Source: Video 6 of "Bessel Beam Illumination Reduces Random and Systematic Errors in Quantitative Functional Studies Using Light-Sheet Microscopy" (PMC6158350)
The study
The authors image calcium signals in the brains of living zebrafish larvae with a light-sheet microscope, in which a thin sheet of light enters from the side. They compare two ways of forming the sheet, a conventional Gaussian beam and a Bessel beam, and ask how each affects measurements of neuronal activity.

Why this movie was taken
It is a digital zoom into the hindbrain of one 4 dpf Tg(elavl3:H2B-GCaMP6s) larva, in a transverse plane, without stimulation, imaged with the Gaussian beam. Neurons carry the calcium sensor GCaMP6s in their nuclei (grey, brighter when calcium rises). It is a single panel, despeckled and with local contrast enhanced. Circles mark hand-picked cells: red and blue on two adjacent lines along the illumination direction (horizontal here), yellow chosen from a hindbrain circuit elsewhere. No clock or scale bar is shown; the paper gives 44 Hz acquisition, usually reduced to 5.5 Hz, but the rate of this file is not stated.

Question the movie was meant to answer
How does the fluorescence of individual cells vary over time, and how do the signals compare within and between the marked groups?

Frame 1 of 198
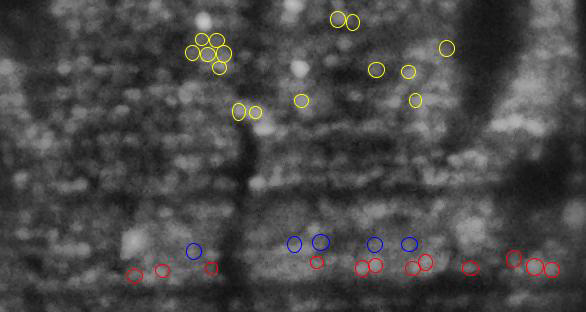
Hindbrain neurons at 4 days are already wired into circuits that are active without any stimulus, including, from other work, populations that alternate between left and right and bias swimming. When such a neuron fires, calcium enters through voltage-gated channels and spreads into the nucleus, where histone-tethered GCaMP6s binds it and brightens. Because the sensor is nuclear and slow, it reports bursts smoothed over seconds rather than single spikes.

The neurons appear as packed round nuclei on both sides of a dark seam, probably the midline. Darker zones between them probably hold neuropil, whose axons and dendrites carry no nuclear sensor, or ventricle and tissue edge. The circuit group includes a tight cluster on one side of the seam and scattered cells mainly on the other; the two line groups span both sides.

Most nuclei are moderately bright, the circled ones included, while a few stand out. One frame cannot separate recent firing from high expression or high resting calcium. The movie will show whether cells fluctuate independently or together. Synchrony within the circuit group could reflect shared input, but synchrony along a line could also come from the shared beam, since dark streaks already run along its path.

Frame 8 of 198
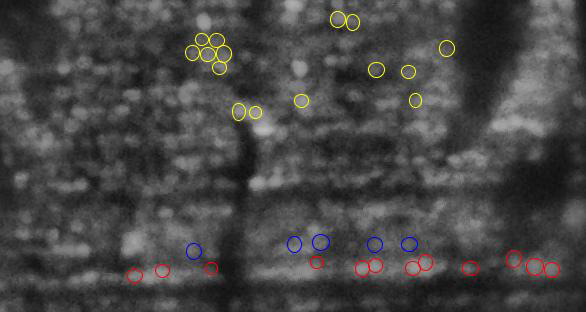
The line-marked hindbrain neurons give no sign of a burst here; what changes on their rows is mostly the light reaching them. Nuclei on the red-marked line dim and rebrighten together, bright at frame 5, dimmer at 6 and 7, and bright again at 8, along with the tissue between them and across the midline. The adjacent blue-marked line does the opposite, with a streak through it at frame 3, when the red line is dim. Nuclear GCaMP6s takes about 3.5 to 4.1 s to decay [PMC8154985], so unless frames are widely spaced, calcium could hardly reverse this fast.

Something upstream in the beam is probably casting moving shadows, perhaps blood flow, which was the suspected cause of similar wobbling stripes in another light-sheet study of larval brain activity [PMC6376877]. The patch lateral to the blue line drops abruptly at frame 4, in step with a swap, so falling calcium need not be the cause.

Away from these rows the changes look different. Two isolated bright nuclei, one beside the tight cluster and one across the midline, fade smoothly by nearly a fifth, as neurons recovering from an earlier burst would. By frame 8 tissue between the midline and the scattered circuit cells has begun to brighten, while most circuit cells have changed little.

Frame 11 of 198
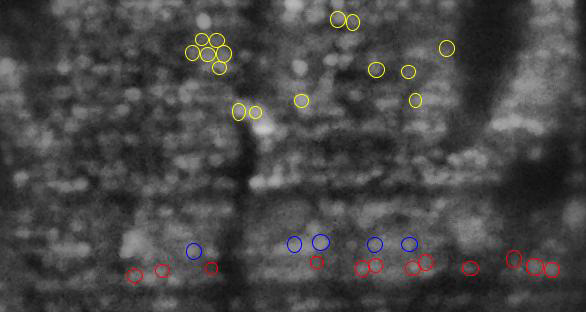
Neurons beside the midline are becoming active, while the line-marked cells continue to follow the light. Between the midline and the scattered circuit cells, a pair of nuclei and an oblique strip of tissue below them brighten steadily from frame 8 to 11, each by roughly a fifth to a third. The rise crosses several beam rows, builds in one direction and comes without any shift of the neighbouring nuclei, so neither a moving shadow nor sliding tissue explains it well. Calcium entering these nuclei during a burst fits better.

Several circuit cells rise with them, most clearly those at the midline and the scattered cells nearest the pair, by around 3 to 12 percent each. The tight cluster across the midline changes little. Shared input to the scattered cells is one explanation; a wider event that also includes unmarked cells is another.

The red-marked nuclei dim at frame 9, partly recover at 10 and dim again at 11, together with the tissue between them. Several blue-marked cells are instead brighter at 9 and 11. That opposition between neighbouring lines again suggests light being blocked or redirected upstream, rather than two neuronal groups alternating.

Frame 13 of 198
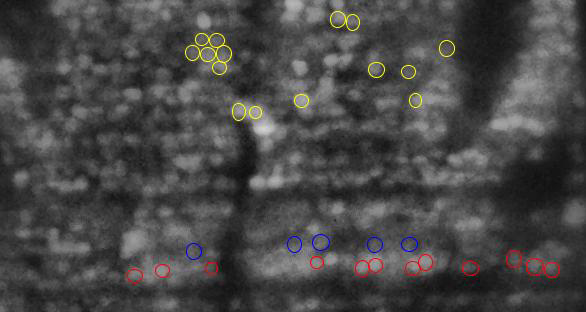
The light reaching the two marked lines swaps again, and the neurons on them brighten or dim with it. At frame 12 the red line is still dim and the blue line bright; by 13 most red-marked nuclei, the unmarked nuclei and the diffuse tissue between them have brightened on both sides of the midline, while the blue line and the patch lateral to it have dimmed. Neurons sharing a burst could brighten together, but nuclear GCaMP6s should not clear from the neighbouring row in one frame unless frames are widely spaced. A moving shadow or bending of the beam upstream, perhaps by blood cells, explains both halves of the swap better.

The neurons beside the midline ignore this swap and go on loading calcium. The pair of nuclei and the oblique strip brighten again, the strip by close to a fifth over two frames, and individual nuclei in the strip become easier to see as they brighten. Scattered circuit cells, especially those nearest the midline, continue to rise with them, and the nuclei around the most lateral of the lower circuit cells now start upward too. The tight cluster stays nearly flat.

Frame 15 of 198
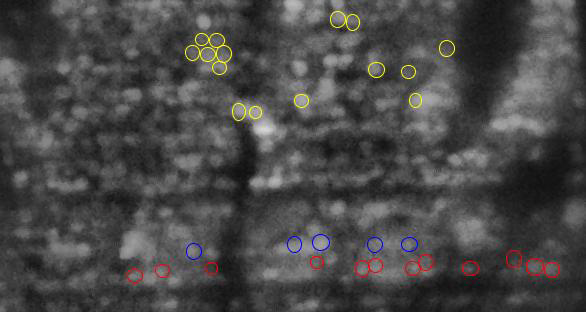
The light shifts back from the red-marked neurons to the blue-marked ones, reversing the swap at frame 13. Most red-marked nuclei dim at frame 14 and stay dimmer at 15, while blue-marked nuclei and the diffuse tissue around them brighten. On the side with most of the marked cells, the dimmer red row now lies between a brighter strip at the blue level and another just beyond it. Beam light bent or blocked upstream, possibly by passing blood cells, would give such narrow bands. A circuit burst would have to respect beam rows and include the tissue between nuclei.

The patch lateral to the blue line brightens again. Part of this is the returning light, but it now exceeds its level before the swap, so calcium may be rising there as well.

Off these rows the activity is spreading. The medial strip and pair brighten further, and the tissue beside the most lateral of the lower circuit cells gains about 10 percent from 13 to 15, its circled nucleus with it. Several scattered circuit cells therefore rise together, with the medial cells ahead of the lateral ones. The tight cluster shows only slight change.

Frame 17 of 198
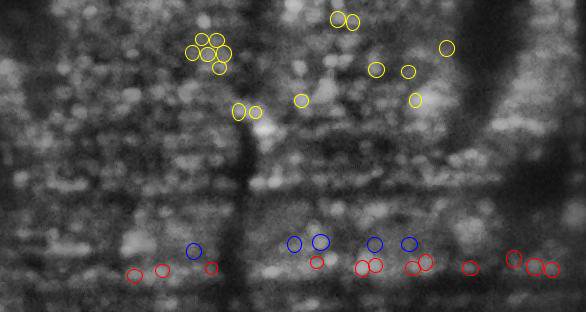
Neurons around the most lateral of the lower circuit cells are loading calcium, as part of a burst that now involves many hindbrain cells. The tissue beside that cell brightens through 16 and 17 and the circled nucleus with it, a local rise that does not follow the beam rows. The medial strip, the nuclei at the midline and caudal groups on both sides of it are bright too. About a fifth of this hindbrain view is now clearly brighter than its dimmest, and nuclei have not shifted, so tissue moving into the sheet is unlikely.

The circuit cells take part unequally. Those at and near the midline are at or near their brightest, the more lateral ones are still climbing, and the tight cluster stays almost flat except for its cell nearest the midline pair, which is already bright. This order could mean that activity recruits medial cells first, or only that lateral cells burst longer.

The line-marked neurons still mostly follow the light. At frame 16 the blue line remains bright and the red dim; at 17 they swap, with red-marked and unmarked nuclei on that row brightening on both sides of the midline. The swap keeps recurring, which again fits a changing obstruction upstream, not two alternating populations.

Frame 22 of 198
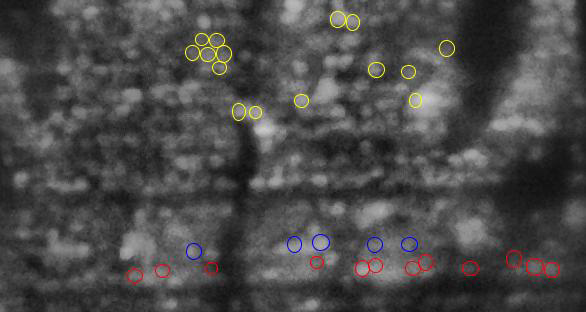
The hindbrain burst now splits in time: medial cells have reached their peak while lateral ones still gain calcium. The pair of nuclei and the oblique strip level off near frames 17 to 22, and the circuit cells at the midline begin to fade, whereas the tissue around the most lateral of the lower circuit cells, the caudal group across the midline and an oval group lateral to the blue line keep brightening. One blue-marked cell, the second from the midline, also climbs steadily through the swaps, so even a line cell can carry real calcium under the flicker. The tight cluster stays nearly flat.

Most change on the two marked lines still follows the light. The unmarked nucleus beside the red-marked cell nearest the midline is bright at frame 17, dim at 18, brightest at 19, then dim through 22. Nuclear GCaMP6s should not flip like that unless frames are seconds apart. At 19 the tissue around it and the red-marked pair brighten too, while the blue-marked nuclei and the patch lateral to them dim; by 22 the blue side and the patch have recovered. At 21 the red-marked pair is fairly bright but this nucleus is not, so shadow edges probably fall within a single row of cells.

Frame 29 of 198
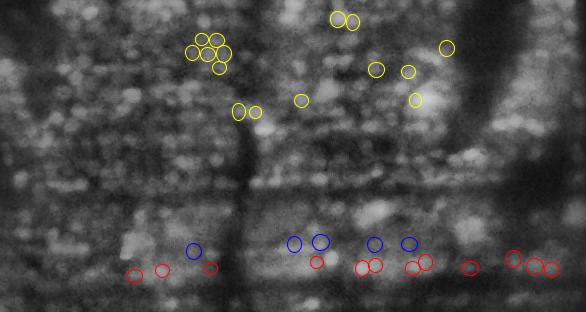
The burst is close to its widest extent, and calcium now shows even on the marked lines. Around frames 27 to 29 lateral neurons peak: the tissue beside the most lateral of the lower circuit cells, the caudal group across the midline and another group lateral to the midline on that side. The medial strip and pair, which peaked first, are starting to fade. Nearly a quarter of this field is bright, on both sides of the midline, so the event is bilateral rather than left-right alternating. The tight cluster is mostly left out.

The unmarked nucleus beside the red-marked cell nearest the midline dims at frame 24, brightens through 25 and 27, peaks at 28 and stays fairly bright at 29. Its frame-to-frame jumps belong to the light, since the red-marked pair farther along also brightens around 27 and 28. Its average, however, has climbed well beyond that of the row since frame 22, so a burst in this cell probably adds to the flicker. The first red-marked cell of that pair climbs in a similar way.

At 29 the diffuse tissue on the midline side of this row brightens while the blue-marked nuclei dim, another partial swap between rows.

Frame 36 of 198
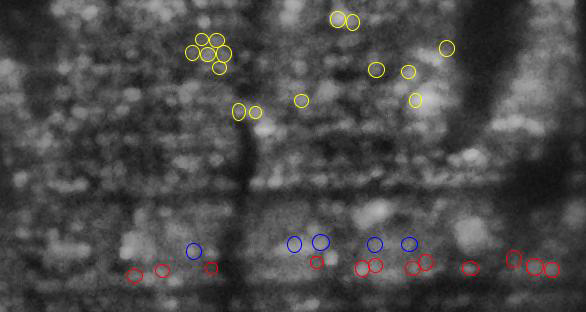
The burst begins to subside in the cells that fired first, while the latest ones reach their peak. The medial strip, the pair and the circuit cells nearest the midline all fade from frame 29 to 36. The caudal group across the midline peaks near 32, the oval group by about 34, and the scattered circuit cells farthest from the midline near 35 to 37, while the tissue around the most lateral of the lower circuit cells has just passed its maximum. The circuit cells therefore share one slow rise and fall with staggered timing; the tight cluster hardly joins.

The unmarked nucleus beside the red-marked cell nearest the midline dims at frame 30, is brightest at 31, stays fairly bright through 34, dims at 35 and partly recovers at 36. The jumps follow the light, as does the patch lateral to the blue line, dim at 31 and bright by 33. The nucleus nevertheless stays well above its level before the burst, which light alternating evenly would not give.

The brighter nucleus of the red-marked pair farther along the row stays bright through 31, including when its neighbour dims at 30, then remains lower from 33 to 36. Calcium clearing after its burst now seems the likelier cause, although light contributes.

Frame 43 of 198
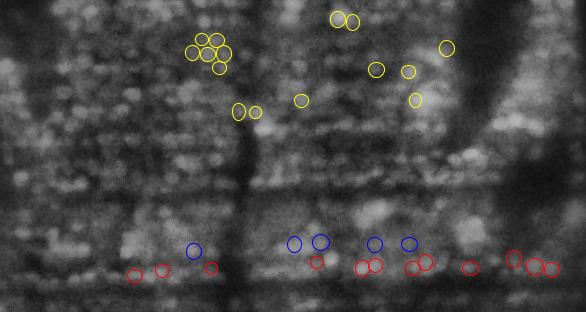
The hindbrain burst is now decaying across most of the cells that joined it. From frame 36 to 43 the medial strip and pair lose brightness quickly, and the circuit cells at the midline, the scattered ones and the tissue around the most lateral of the lower circuit cells all fade in place without changing shape. Such a shared, smooth decline over many frames is what calcium leaving nuclear GCaMP6s should look like, and it favours a real burst over tissue drifting in the sheet. The patch lateral to the blue line holds its brightness, so recovery is not uniform. The tight cluster, which barely rose, shows little fall.

On the marked lines the light still adds rapid swings. A narrow row of nuclei and diffuse tissue lights up on both sides of the midline at frame 39, is dimmer at 41 and 42, and brightens again at 43, along with the brighter of the red-marked pair. A changing obstruction or bending of the beam upstream remains the likelier cause.

The unmarked nucleus near the midline is rather dim at 39, when that row is bright, then recovers by 41. Neighbouring cells can therefore appear out of step simply because shadow edges pass between them.

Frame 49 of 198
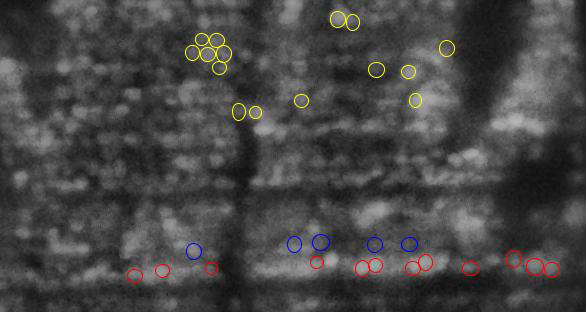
The burst goes on decaying in the scattered circuit cells while a small new group switches on across the midline. The tissue beside the most lateral of the lower circuit cells is dimmer at 49 than at 43, the medial strip and pair have lost most of their gain, and the midline circuit cells are near their unexcited look, a common calcium decline. Meanwhile the blue-marked cell on the opposite side of the midline and its neighbours brighten from frame 46 and hold that level whenever light reaches them. Nuclei next to one another rising while the rest fall suggests a separate local burst.

The marked lines also go through a clear light swap. Red-marked nuclei are fairly bright at frame 45 and dimmer from 46 to 48, while tissue around the blue-marked nuclei and the patch lateral to them brightens. At 49, red-marked nuclei, unmarked neighbours and the diffuse tissue between them brighten within one frame on both sides of the midline, as the blue level and the patch dim. Neighbouring nuclei could not also empty of calcium in that step, so light redirected or unblocked upstream remains likelier.

At 44 the unmarked nucleus near the midline is dim while a red-marked cell farther along stays bright, so even cells on one line need not share every shadow.

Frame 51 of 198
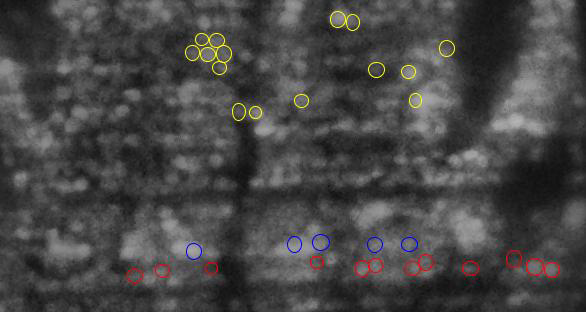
The red-marked neurons lose the light they gained at frame 49, and the row beside them gains it. The red row fades in two steps. At frame 50 the diffuse tissue between nuclei is already dimmer, while the marked nuclei and the unmarked nucleus near the midline still stand out. By 51 these nuclei have dropped too, and the tissue around the blue-marked cells has brightened on both sides of the midline, as has the patch lateral to them.

The unmarked nucleus loses about a quarter of its brightness in that single step, too fast for nuclear GCaMP6s unless frames are seconds apart. More likely a shadow edge or bent beam, perhaps from blood cells upstream, crossed the row gradually.

Two frames are too few to show much of the slower calcium changes. The neurons around the most lateral of the lower circuit cells are still above their surroundings at 51 but no brighter than at 49, consistent with the decline already under way. The blue-marked cell across the midline returns to high brightness as light comes back, so its recent rise persists. The tight cluster shows no change.

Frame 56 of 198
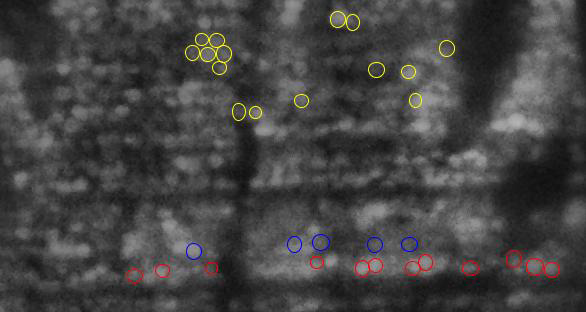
The red-marked neurons receive two more pulses of light, one partial and one full. At frame 53 the red-marked pair, the diffuse tissue below it and a strip across the midline brighten, while the unmarked nucleus near the midline stays dim. The row fades through 54 and 55. At 56 that nucleus, the red-marked pair and the tissue around them brighten in one step, as the blue level and the patch lateral to it dim.

A shared burst is an unlikely cause, since calcium would have to clear from neighbouring nuclei in the same step. The pulses are three frames apart, about half a second if the file runs at 5.5 Hz. Heartbeat-driven blood flow upstream could act that fast, but this is a guess, as earlier swaps were irregular.

The tissue beside the most lateral of the lower circuit cells is dimmer at 56, continuing the smooth calcium decay it shares with the other scattered circuit cells. Just rostral to it, a compact group that had been steady begins to brighten, so activity is moving on to other neurons. The blue-marked cell across the midline stays bright except where the shadow touches it. The tight cluster shows no shared rise.

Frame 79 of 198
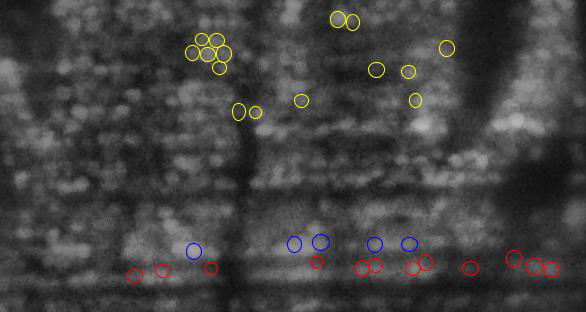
New groups of neurons hold calcium while the earlier burst dies away. The compact group just rostral to the most lateral of the lower circuit cells brightens from frame 56 and is near its maximum by 73 to 79, about 15 percent above its level at 55, while the tissue beside that cell itself, which took part in the earlier burst, has almost returned to rest. The blue-marked cell across the midline and two neighbouring nuclei stay bright throughout, aside from brief shadows, which suggests sustained firing. The circuit cells nearest the midline are back to a low level, and the tight cluster is flat.

On the red line the light keeps switching every frame or few. The row is dim around 57 to 60, bright from 61 to 63, mostly dim from 64 to 69, then bright at 70, from 73 to 76 and at 78, with dim frames between. At 79 a narrow dark band crosses the upper part of the red row, erasing the unmarked nucleus near the midline, while the tissue on either side of the band brightens, partly across the midline too. Synchronized neurons would not silence a thin strip that includes the diffuse tissue between nuclei, so an obstacle upstream, perhaps a blood cell, fits better.

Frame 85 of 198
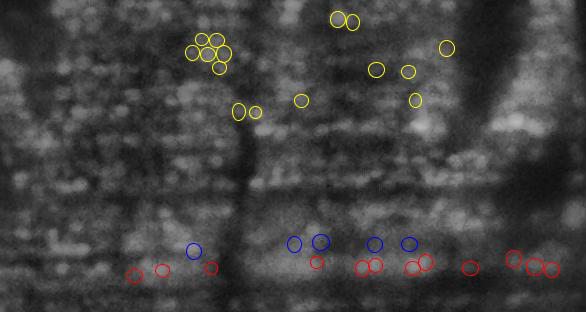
The dark band that cut through the upper red row at frame 79 is gone by 80, and the red-marked neurons then receive two pulses of light. The row is still fairly dim at 80 and 81. At 82 and 83 the red-marked nuclei and the diffuse tissue between them brighten; they fade at 84 as the blue level recovers, then brighten again at 85. At that last step a dark strip runs through the blue-marked nuclei beyond the midline, and the blue-marked cell on the opposite side dims with it, though it was still bright at 84.

Calcium bursts could raise the red row, but nuclear GCaMP6s should not rise, fall and rise again this quickly unless frames are seconds apart, nor should neighbouring cells and tissue darken in the same step. An obstacle or bent beam upstream, probably shifting between rows, explains both halves.

The compact group rostral to the most lateral of the lower circuit cells stays bright through these swaps. The circuit cells at the midline, with the tight cluster's cell nearest them, brighten a little by 85 for the first time since the large burst faded. Because they lie off the flickering rows, a small renewed burst is possible, but the change is slight.

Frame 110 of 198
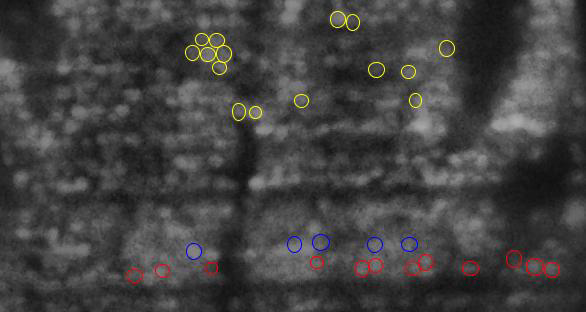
A small burst reappears in the medial circuit while the longer-lasting groups fade. The circuit cells at the midline brighten briefly around frames 86 to 87. They rise again from about 107 to 110, together with the tight cluster's cell nearest them, the unmarked pair medial to the scattered circuit cells and nuclei farther caudal. These cells span several beam rows and both sides of the midline, so a shadow fits poorly; they also took part in the large early burst. Shared input is likely, though brief tissue movement through the sheet cannot be excluded.

The blue-marked cell across the midline and its neighbours lose their long-held brightness between about 94 and 110, and the compact group rostral to the most lateral of the lower circuit cells declines slowly, both as calcium would after sustained firing. The patch lateral to the blue line is somewhat brighter than at 85.

The red-marked row is dim at 89 and 93 apart from single bright frames, bright from 95 to 99 while the blue level darkens, and then switches several times, bright at 101 and again from 107 to 109. Nuclei and diffuse tissue change together across the midline and opposite to the adjacent row, which still favours beam light redirected upstream.

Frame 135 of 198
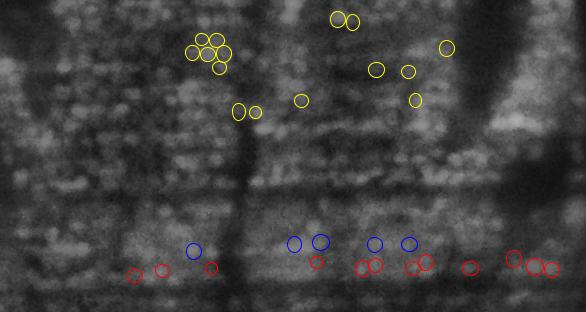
The medial circuit neurons complete their small shared burst, and two longer-lasting signals run down. The circuit cells at the midline, the tight cluster's cell nearest them, one scattered cell and the unmarked pair beside it peak together near frame 112 and fade within about 6 to 8 frames. Only some circuit cells take part; the rest of the tight cluster and the most lateral cells stay flat. A fainter rise follows near 138 at most, outside this interval's clear events, so no rhythm can be claimed yet.

The compact group rostral to the most lateral of the lower circuit cells declines steadily and by 135 is indistinguishable from rest. The patch lateral to the blue line also falls between about 120 and 130 and does not recover when the light returns, so falling calcium probably contributes there.

The red-marked row receives several pulses of light: at 111, 114 to 115, 120, 122 to 124 and 130, with more from 132. Each includes the diffuse tissue between nuclei and reaches across the midline, usually as the blue level darkens. At 116 to 119 and 125 to 129 the row is mostly dim. Such reversals still favour redirected light over firing.

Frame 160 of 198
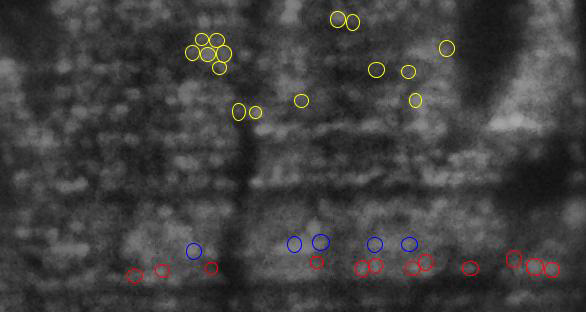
The medial circuit neurons fire together again, while the rest of the circuit stays at rest. Near frame 153 the pair of unmarked nuclei beside the scattered cells reappears. The circuit cells at the midline, the tight cluster's cell nearest them and a scattered cell close to the pair brighten with it, then fade by about 160. A weaker rise in several of the same cells occurs near 138. The cells lie on both sides of the midline and on different beam rows, so light does not explain their agreement; shared input is likely, with brief movement through the sheet as the alternative. The rest of the tight cluster takes no part.

The tissue beside the most lateral of the lower circuit cells and the group rostral to it stay near rest. The patch lateral to the blue line also remains low.

The red-marked neurons meanwhile receive frequent pulses of light, at 136, 139 to 141, 143, 146 to 147, 149 and, most plainly, 155. At 147 and 155 the whole row lights up across the midline as the tissue around the blue-marked cells darkens. By 156 this has reversed, and the row stays mostly dim through 160. Filling of the tissue between nuclei and simultaneous loss next door still favour light redirected upstream.

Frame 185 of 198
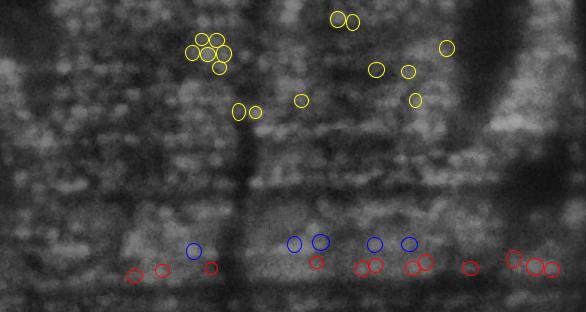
The medial circuit neurons repeat their shared burst, peaking near frame 175, about 22 frames after the last. The unmarked pair reappears, and the circuit cells at the midline, the tight cluster's cell nearest them, the scattered cell beside the pair and unmarked caudal nuclei brighten with it, then fade by about 185. With similar events near 112 and 153, the same cells on both sides of the midline now recur together, so shared input is more convincing than chance. The spacing is irregular overall. Each event is brief for nuclear GCaMP6s if the file runs at 5.5 Hz, so a small movement through the sheet remains an alternative. Most of the tight cluster and the lateral circuit cells stay flat.

The red-marked row receives shorter pulses of light, at 163, 168, 171, 173, 178 to 179 and 183 to 184, and reverses between them within a frame or two. Diffuse tissue brightens with the nuclei, and the blue level usually darkens, which again suits redirected light.

The patch lateral to the blue line is dimmest around 168 to 173 and brighter at 180 to 182. It rises as a whole, diffuse tissue included, so light is the likelier cause. The tissue beside the most lateral of the lower circuit cells stays at rest.

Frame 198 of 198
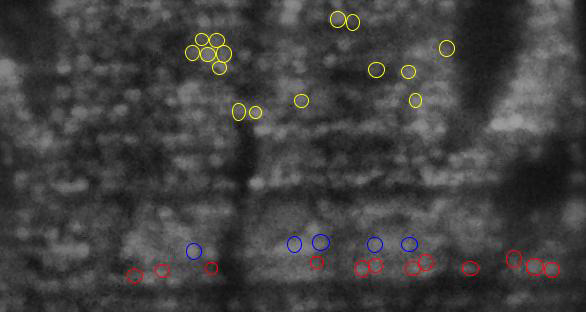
The medial circuit neurons brighten together once more as the movie ends. From about frame 192 the cells at the midline, the tight cluster's cell nearest them, scattered cells and the unmarked pair rise, and they are still bright at 198, some 22 frames after the previous event. Their agreement across beam rows and the midline points to shared input, though movement is not excluded.

The red-marked neurons receive two last clear rounds of light, around frames 186 to 187 and 191 to 192, and are dim at 189 and 194. In both, the red-marked pairs brighten along with the diffuse tissue between them, while the blue level darkens and then recovers. Firing neurons should not clear nuclear GCaMP6s and reload it within four frames, under a second if the file runs at 5.5 Hz. Light redirected upstream, perhaps by blood cells, remains the likelier cause, although local contrast enhancement may exaggerate the neighbouring loss.

Over the whole movie, cells on one line vary together and oppose the adjacent line, so neither pattern is good evidence of neuronal coupling. Many circuit neurons instead share a large slow rise and fall early on, with smaller events later, while most of the tight cluster stays nearly flat. Flicker of this kind could hide such signals or create false correlations along the beam.

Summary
Two processes overlap. The first is a slow, bilateral calcium burst. Tissue and nuclei beside the midline brighten from about frame 8 and peak near 15–21. Lateral groups and caudal groups across the midline peak near 25–38, when almost a quarter of the field is bright. All then fade smoothly, the faster ones by about 60. Fitted decays of 12–27 frames are 2–5 s at 5.5 Hz, close to the 3.5–4.1 s reported for nuclear GCaMP6s [PMC8154985]. Nuclei shift by no more than about half a pixel, so sliding tissue does not explain it. As this burst fades, the blue-marked cell across the midline stays bright from 46 to about 94, and a group rostral to the most lateral of the lower circuit cells is bright from about 58 to 120. Later, medial cells brighten briefly together near 87, 112, 153, 175 and 198.

The second is fast flicker on the marked lines. Red-marked nuclei and the tissue between them brighten on both sides of the midline as the blue level darkens, more than 30 times, without a clear rhythm. At 79 a dark band cuts through the red row. Absorption or refraction upstream is likely; blood flow was suspected for similar wobbling stripes elsewhere [PMC6376877].

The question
The movie answers much of it. On the frame-to-frame scale, the average red signal on the side with most marked cells opposes the blue one strongly (correlation about −0.89), while circuit cells ignore both. Pairwise correlations of the raw traces average about 0.5 within red, 0.6 within blue, −0.2 between them, and 0.7 within the circuit group. The circuit value rests mainly on the slow burst; the line values largely on light. Most of the tight cluster is nearly flat, whereas the midline and scattered cells share the burst, medial before lateral. A few line cells, such as the second blue-marked cell from the midline, add calcium of their own. Local contrast enhancement may distort amplitudes. The matching Bessel movie of this larva was not available. In another larva filmed with both beams, row flicker shared across the midline was weaker with the Bessel beam (at most about 1% against 4%), which supports a beam effect.

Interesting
The large burst is active on both sides at once, unlike the left-right alternation of the known hindbrain oscillator [PMC5608914]. Swimming effort, arousal or the onset of the imaging light could have triggered it; this is a guess. Confidence in the burst is high, in its cause low. Recording tail movements, or starting the laser well before imaging, would test it.

The later medial events recur at intervals of about 22 to 41 frames and involve the same cells on both sides. Shared input is likely, but each lasts only a second or two at 5.5 Hz, brief for this sensor. Confidence is moderate. A calcium-insensitive red nuclear marker would separate firing from movement through the sheet.

Two isolated nuclei are brightest at frame 1 and fade by about 49. They are probably recovering from activity before or at the start of the recording. Frames before laser onset cannot exist here, so two-photon imaging, which the fish barely sees, would help.

The swaps may carry a record of blood flow upstream. Labelled red blood cells imaged at 44 Hz, or temporarily stopping the heart, would test it.

